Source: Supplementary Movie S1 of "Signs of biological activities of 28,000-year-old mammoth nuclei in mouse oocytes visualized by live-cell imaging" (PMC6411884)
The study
The authors take nucleus-like structures from muscle of a 28,000-year-old woolly mammoth found in Siberian permafrost, inject them into living mouse oocytes, and use live-cell imaging to test whether they respond to the oocyte.

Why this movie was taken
It follows oocytes soon after nuclear transfer, before chemical activation. Panel A: oocyte injected with a nucleus from frozen post-mortem Asian elephant muscle (control). Panels B and C: oocytes injected with mammoth nuclei. The mouse metaphase II oocytes (B6D2F1) were not enucleated, so each also keeps its own chromosomes for comparison. mRNA for both probes was injected beforehand: histone H2B-mCherry (red) marks chromatin; EGFP-EB1 (green) marks microtubules/spindle. Each panel shows H2B alone, EB1 alone, DIC and the merge. Spinning disk confocal, 51 planes 2 µm apart, every 4-5 min. Clock is h:min from the start of imaging, 00:00 to 03:15; panel A is blank in the last frame. No scale bar is visible.

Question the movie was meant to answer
How, if at all, do H2B and EB1 signals at the injected elephant and mammoth nuclei change over time, compared with the oocyte's own chromosomes?

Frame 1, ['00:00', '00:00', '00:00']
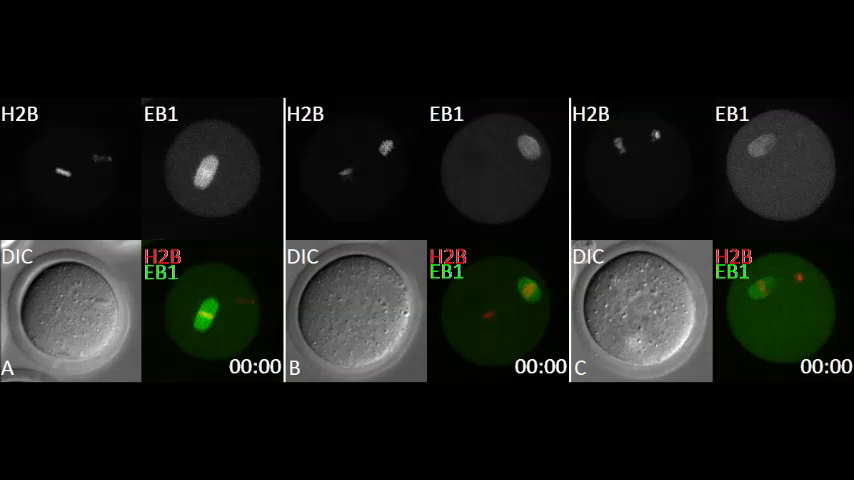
These are mouse oocytes arrested at metaphase II, where high CDK1-cyclin B activity keeps chromosomes condensed on a spindle until fertilization or activation. The oocyte builds that spindle without centrioles, largely through microtubule nucleation and stabilization around chromatin (Ran-GTP is one known signal). In other nuclear transfer work, this cytoplasm breaks down an injected somatic nuclear envelope, condenses the chromatin and can organize a new spindle on it. The experiment asks whether elephant and 28,000-year-old mammoth nuclei can still engage that machinery, with the oocyte's own chromosomes as an internal standard.

At the start, each oocyte holds one EB1-rich, barrel-shaped spindle with H2B-marked chromosomes across its middle, clearest as a tight plate in A, so the meiotic arrest appears intact. A second H2B body without a visible EB1 spindle is probably the donor nucleus: a faint, elongated one near the cortex in A, beside a groove in DIC; a small one deeper in the cytoplasm in B; and a compact, bright one near the native spindle in C. Because H2B-mCherry is made by the oocyte, the donor material has already taken up oocyte histone, by incorporation into chromatin or merely by sticking to it. Neither elephant nor mammoth material has yet organized detectable microtubules.

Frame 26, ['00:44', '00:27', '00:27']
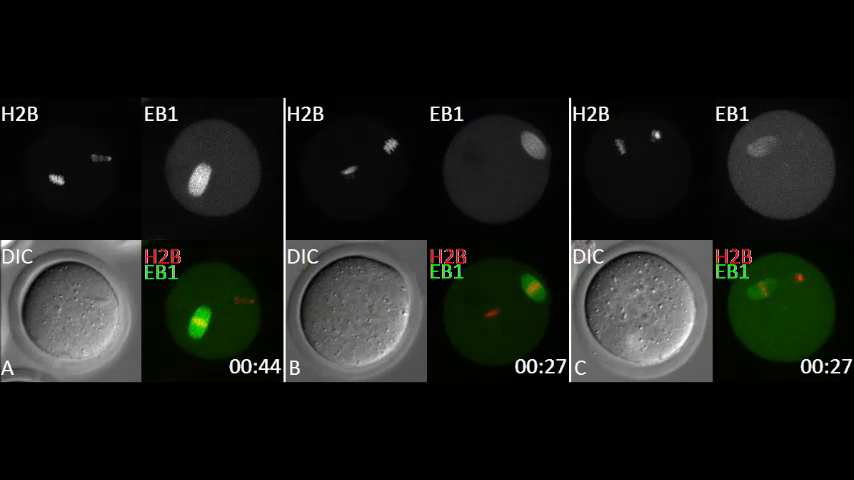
The donor chromatin gains H2B in all three oocytes while they stay in metaphase. The elephant body more than doubles its H2B signal, keeping its beaded, elongated form. The native chromosomes beside it also brighten, by about three quarters, so much of that gain probably reflects H2B-mCherry still being translated. In B the mammoth body doubles and in C, already bright, it rises by nearly a third, while the native chromosomes in both hardly change. The mammoth material is therefore taking up histone on its own account, although nonspecific binding to degraded chromatin would look similar. None has gained a visible EB1 structure, so histone association is running ahead of any microtubule assembly. A covers 44 minutes against 27 in B and C, so these rates are not directly comparable.

The native chromosomes do not separate. In A the spindle shifts off-centre, away from the donor, and its chromosome plate looks thicker and more ragged, either from tilt or from slightly looser alignment. In C the half of the native spindle facing the donor begins to dim relative to the other half, perhaps through tilt. The cytoplasm can support a spindle, but the donor chromatin is not detectably recruiting one yet.

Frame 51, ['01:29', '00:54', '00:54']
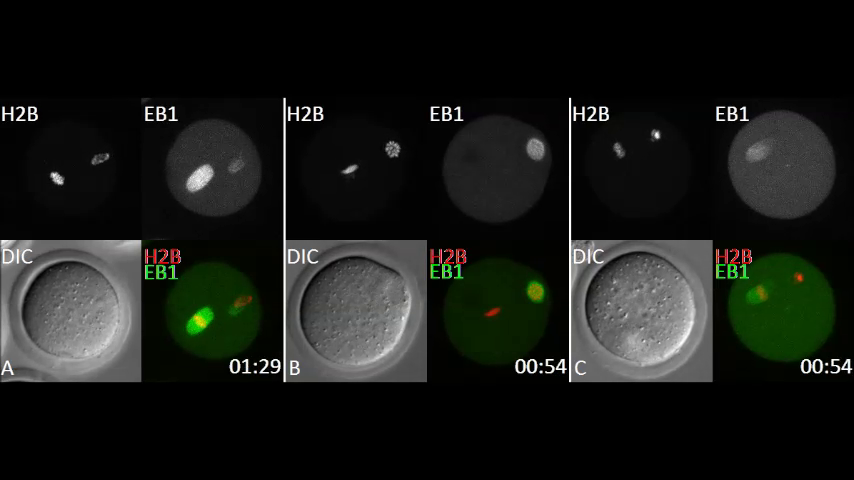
The elephant chromatin is now gathering microtubules, so the metaphase oocyte treats it as a substrate for spindle assembly. Only faint EB1 specks lie near it until about 01:04. By 01:14 an EB1 patch sits beside its inner end, and by 01:29 this is an elongated structure partly overlapping the DNA, still much weaker than the native spindle. As EB1 builds, the H2B body shortens, widens and tilts, probably because microtubules are pulling on loosened chromatin. Chromatin-driven nucleation (Ran-GTP) could explain this, but the offset start also fits an oocyte microtubule-organizing center or a donor centrosome capturing it.

The mammoth bodies in B and C keep their compact shapes and go on gaining H2B, by about half in B and a fifth in C, without EB1 of their own. At 54 minutes this is not yet failure, since A had no clear structure then either.

B's native spindle turns nearly end-on, showing its chromosomes as a rosette. In C the half-spindle facing the donor has dimmed to less than half the EB1 of the other side, through tilt, depth or real loss of microtubules. No chromosomes separate, so all three oocytes remain arrested.

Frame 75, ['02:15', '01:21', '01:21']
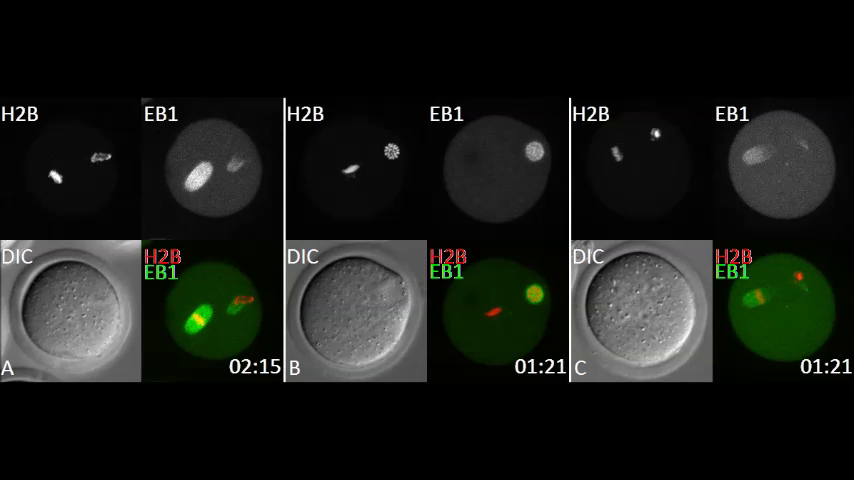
The elephant chromatin keeps its microtubules but is not organizing them into a normal metaphase spindle. EB1 extends inward from the DNA as a tapering, lopsided array, looking split into strands around 01:50-02:05, and shorter and broader again at 02:15. The H2B body stays along its cortical side as a beaded outline with a paler centre rather than forming a plate across the middle. Missing kinetochores alone need not prevent bipolarity, because in other mouse eggs DNA-coated beads without kinetochores induce bipolar spindles (PMC2664963). Damaged or unevenly accessible chromatin, nucleating microtubules on one side, is an alternative. Persistence strengthens the case for real assembly, but the array stays far weaker than the native spindle in the same cytoplasm.

In C, a faint EB1 streak first shows near the mammoth body at about 01:15-01:18 and is brighter at 01:21, separated from the H2B, which does not change shape. It may be the first microtubule recruitment there, but a cytoplasmic aster approaching the DNA would look the same. The mammoth chromatin in B remains compact; faint specks come and go off its inner end without settling on it. The native chromosomes stay unseparated, so arrest holds.

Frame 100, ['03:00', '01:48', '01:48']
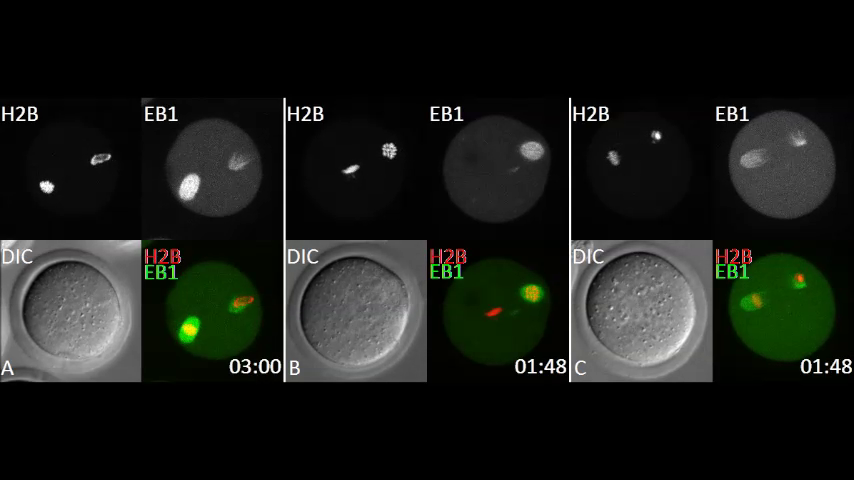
The mammoth chromatin in C is now acquiring microtubules, so DNA this old can still engage the oocyte's spindle machinery to some degree. The EB1 streak thickens until it touches the H2B body, at its brightest point outshines the native spindle by about 01:30, and by 01:48 is a fan partly overlapping the DNA. This makes a merely passing aster less likely, although capture of an oocyte microtubule-organizing center remains possible alongside chromatin-driven nucleation. The H2B body stays compact, with no metaphase plate.

In B, an EB1 streak persists from about 01:33 between the mammoth body and the native spindle, sharpens by 01:42, and then drifts away from the H2B toward the spindle. It is probably an independent cytoplasmic array rather than recruitment by this DNA. Small EB1 foci also appear far from both DNA masses from about 01:39, so other sites are assembling microtubules.

The elephant array nearly doubles its EB1, covering more of the chromatin by 03:00, but stays lopsided. Its H2B forms a clearer loop-like outline, either loosening chromatin or histone collecting at the edge of a dense nucleus. A's native spindle moves close to the cortex, probably by actin-based positioning, and its rounder plate probably reflects tilt. No native chromosomes separate.

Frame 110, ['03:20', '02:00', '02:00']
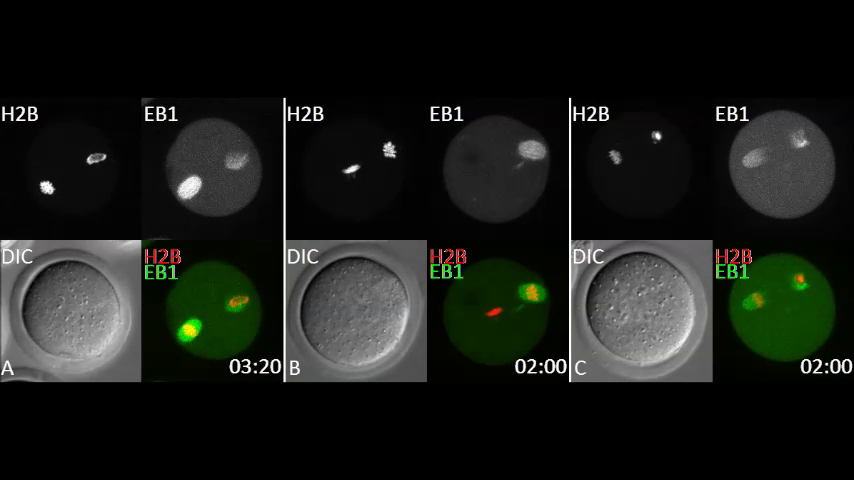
The elephant chromatin is drawing more microtubules into close contact but still has no bipolar spindle. Its EB1 array gains about a third, mostly by 03:10, and becomes broader and more compact, wrapping much of the DNA while H2B keeps its loop-like outline. Microtubules are probably bundling around the chromatin without the balanced sorting that would make two poles; a change in viewing angle could add to the broadening.

The mammoth chromatin in C holds its EB1 fan and keeps adding to it, with a brighter focus beside the H2B and weaker signal spreading around it. Persistence supports real association, while the focus fits a captured organizing center as well as chromatin-driven nucleation. In B, the EB1 streak keeps moving away from the H2B and closer to the native spindle, so recruitment by the mammoth DNA becomes unlikely; that spindle, or cytoplasmic flow, is probably drawing it in.

B's native spindle tips partly away from end-on, its EB1 outline lengthening and its rosette losing its ring form, without lying side-on. A's keeps turning at the cortex. Neither separates its chromosomes, so metaphase arrest still holds.

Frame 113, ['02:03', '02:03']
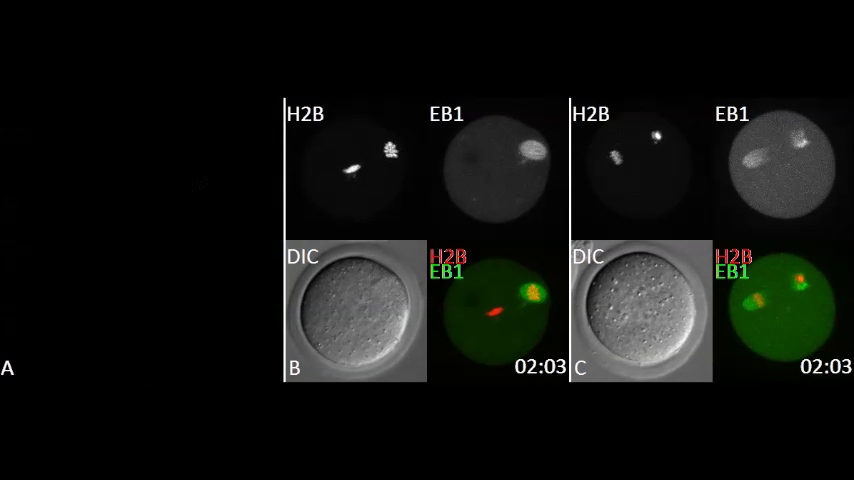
The mammoth chromatin changes little in these three minutes, so both B and C hold the states they had reached. In C, the EB1 fan and its brighter focus stay against the compact H2B body, which supports a stable association rather than a passing aster, but the chromatin forms no plate and the array no second pole. In B, the H2B body remains dense and tapered with no EB1 on it. The streak has moved on to the edge of the native spindle, farther from the mammoth DNA, so it is being gathered by the oocyte's own spindle or carried there, not recruited by the donor.

The two mammoth bodies share H2B association but differ in microtubule engagement, perhaps because the surviving chromatin differs in integrity or lies at different distances from microtubule-organizing material. Native chromosomes remain unseparated on their spindles, so metaphase arrest persists. A's recording has ended, so its blank panel says nothing about the elephant chromatin.

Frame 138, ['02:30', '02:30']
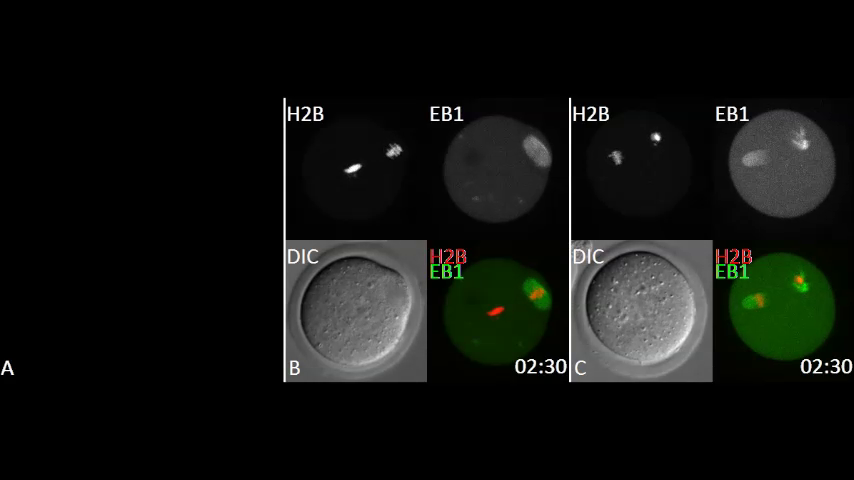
The mammoth chromatin in C keeps adding microtubules and reshapes them without making a spindle. The EB1 fan opens into splayed strands around a bright focus beside compact H2B, and from about 02:12 one strand reaches past the DNA to its far side, becoming clearer by 02:30. This fits microtubules growing from an organizing center near the DNA, or nucleated around the chromatin, with no sign of sorting into two equal poles.

In B, the EB1 streak reaches the native spindle and can no longer be told apart from it by about 02:06-02:12, so it was probably an independent array that merged with that spindle. Small EB1 foci in the cytoplasm far from both DNA masses persist, and several brighten by 02:30. They are probably free organizing centers, so microtubule assembly is possible in this cytoplasm while the dense, tapered mammoth body shows none of its own so far.

B's native spindle rotates along the cortex from nearly end-on, its rosette narrowing toward a band only after about 02:21. Its chromosomes stay together, as do C's, so metaphase arrest holds.

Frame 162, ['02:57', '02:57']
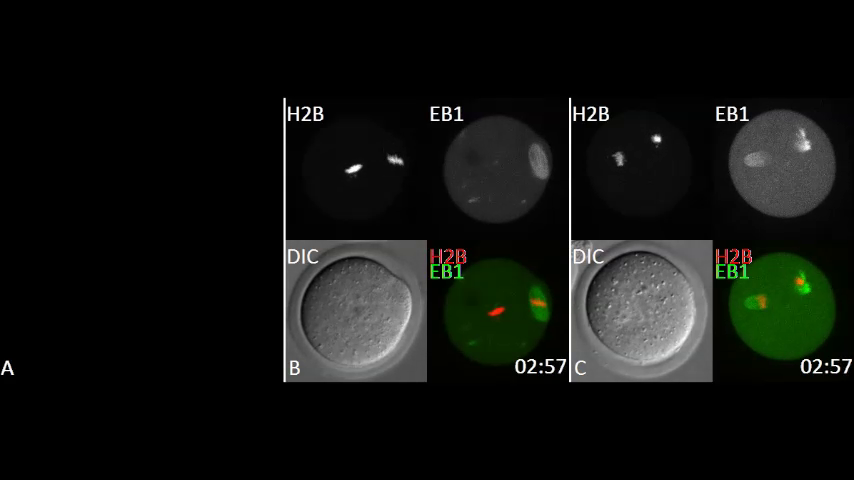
The mammoth chromatin in C keeps its microtubules, and they regroup rather than mature into a spindle. From about 02:39 the splayed strands consolidate into two unequal bundles, a broad bright one against one side of the H2B body and a thinner one, more than doubling in EB1, that runs past its flank to the far side. This could be motor-driven bundling around an organizing center. EB1 now lies firmly on both sides of the H2B, but the array has no matched poles and the chromatin no plate, so it is not a normal bipolar spindle.

In B, the mammoth body stays dense and without an array, though a speck of EB1 becomes just detectable against its edge by about 02:51-02:57. Distant cytoplasmic foci brighten further and one lengthens into a short streak. Microtubule assembly is thus more advanced away from this DNA than on it, which suggests that the chromatin or its location limits engagement, without excluding a slow start.

B's native spindle keeps turning until it lies along the cortex, and its chromosomes tighten into a side-on band, mainly by 02:42. That is rotation; native chromosomes remain unseparated in both oocytes.

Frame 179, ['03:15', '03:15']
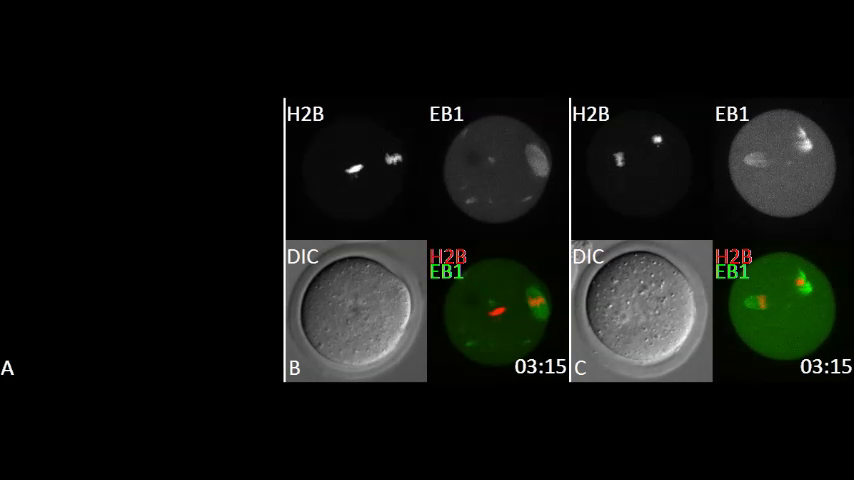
The mammoth chromatin in B now has an EB1 focus close by, but it does not hold on to it. The focus brightens abruptly beside the tapered H2B body at about 03:00, reaches full strength by about 03:09 and stops growing, while it moves away and more than doubles its gap to the DNA; the chromatin itself stays put. It could be local nucleation by chromatin that then detaches, or a free organizing center like those persisting elsewhere in the cytoplasm. Late contact with the microtubule machinery is possible here, but stable recruitment is not shown.

In C, EB1 bundles extend on both sides of the compact H2B body. The thinner, far-side one keeps strengthening while the broader one remains dominant, so the array is becoming less one-sided but still lacks matched poles and a plate. At its brightest it has about two and a half times the EB1 of the native spindle, so recruiting microtubules has not been enough to produce bipolar order. The native spindle's donor-facing half is now only about a fifth as bright as its other half, from depth or tilt or from real loss of microtubules.

B's native chromosomes look broader and more ragged as the spindle tilts, but no sets separate in either oocyte. Metaphase arrest holds to the end, and neither mammoth body forms a spindle comparable to the native one.

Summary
The metaphase II cytoplasm keeps the oocyte's chromosomes on a spindle, with cell-cycle arrest held in part by CDK1-cyclin B. It can also supply histones and microtubules to foreign chromatin. From 00:00, donor bodies in all three oocytes carry H2B, and all gain more: about eightfold on the elephant body while the native chromosomes beside it rise threefold, about fivefold on the mammoth body in B, and by more than half on the bright one in C, mostly in the first hour. Part of this reflects accumulating reporter.

Microtubules follow later and unevenly. The elephant chromatin gains an EB1 array between about 01:09 and 01:29, which broadens around a loop-like H2B outline by 03:20. In C, an EB1 streak at about 01:18 outshines the native spindle by 01:30, splays, reaches past the compact H2B from 02:12 and lies firmly on both sides by 02:57. In B, one streak forms between the mammoth body and the native spindle, then moves to that spindle and merges by about 02:10. A small focus appears beside the mammoth body at about 02:57-03:00 but moves away from it. No donor body forms a clear bipolar spindle with a plate. The native spindles rotate or shift, and C's dims on its donor-facing side, but their chromosomes never separate.

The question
The movie answers this partly. Elephant chromatin gains H2B, then a weaker, lopsided EB1 array (00:00, 01:29, 03:20). One mammoth body (C) gains H2B and acquires a persistent, disordered EB1 array (00:54, 02:00, 02:30, 03:15). The other (B) gains H2B, but only a late adjacent focus that does not stay (03:00, 03:15). Native chromosomes have spindles from the start and keep them. The frames show association, not its mechanism: H2B could be incorporated or merely stuck, and EB1 could be nucleated by chromatin or captured. One elephant and two mammoth examples, without a DNA-free control, cannot establish how general this is or compare the species.

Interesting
1. H2B gain and microtubule recruitment are uncoupled. B's mammoth body becomes bright with no EB1 on it for nearly three hours, so histone binding may not require chromatin able to signal to microtubules. I am confident of the pattern, not the cause. Staining for RCC1, kinetochore proteins and DNA damage, with H2B photobleaching to test stable incorporation, would help.

2. C's disordered array is brighter than its native spindle from about 01:30. Recruitment and bipolar sorting may therefore be separate steps. Missing kinetochores alone are a poor explanation, since kinetochore-free DNA beads induce bipolar spindles in mouse eggs (PMC2664963); too little active chromatin, damage or unbalanced motors could be. I am moderately sure, since depth affects brightness and may also dim C's native half-spindle. Pericentrin staining, Ran inhibition, and injection of beads with and without DNA could separate capture from nucleation.

3. EB1 foci appear in B's cytoplasm from about 01:39, far from either DNA mass, and strengthen to the end (02:30, 03:15). They may be free organizing centers, perhaps increased by injection, oocyte ageing or EB1 overexpression; the streak that merged with the native spindle and the late focus beside the mammoth DNA may belong to the same population. I am confident they appear, but unsure of their identity. Pericentrin staining and uninjected or sham-injected oocytes of equal age would test this.

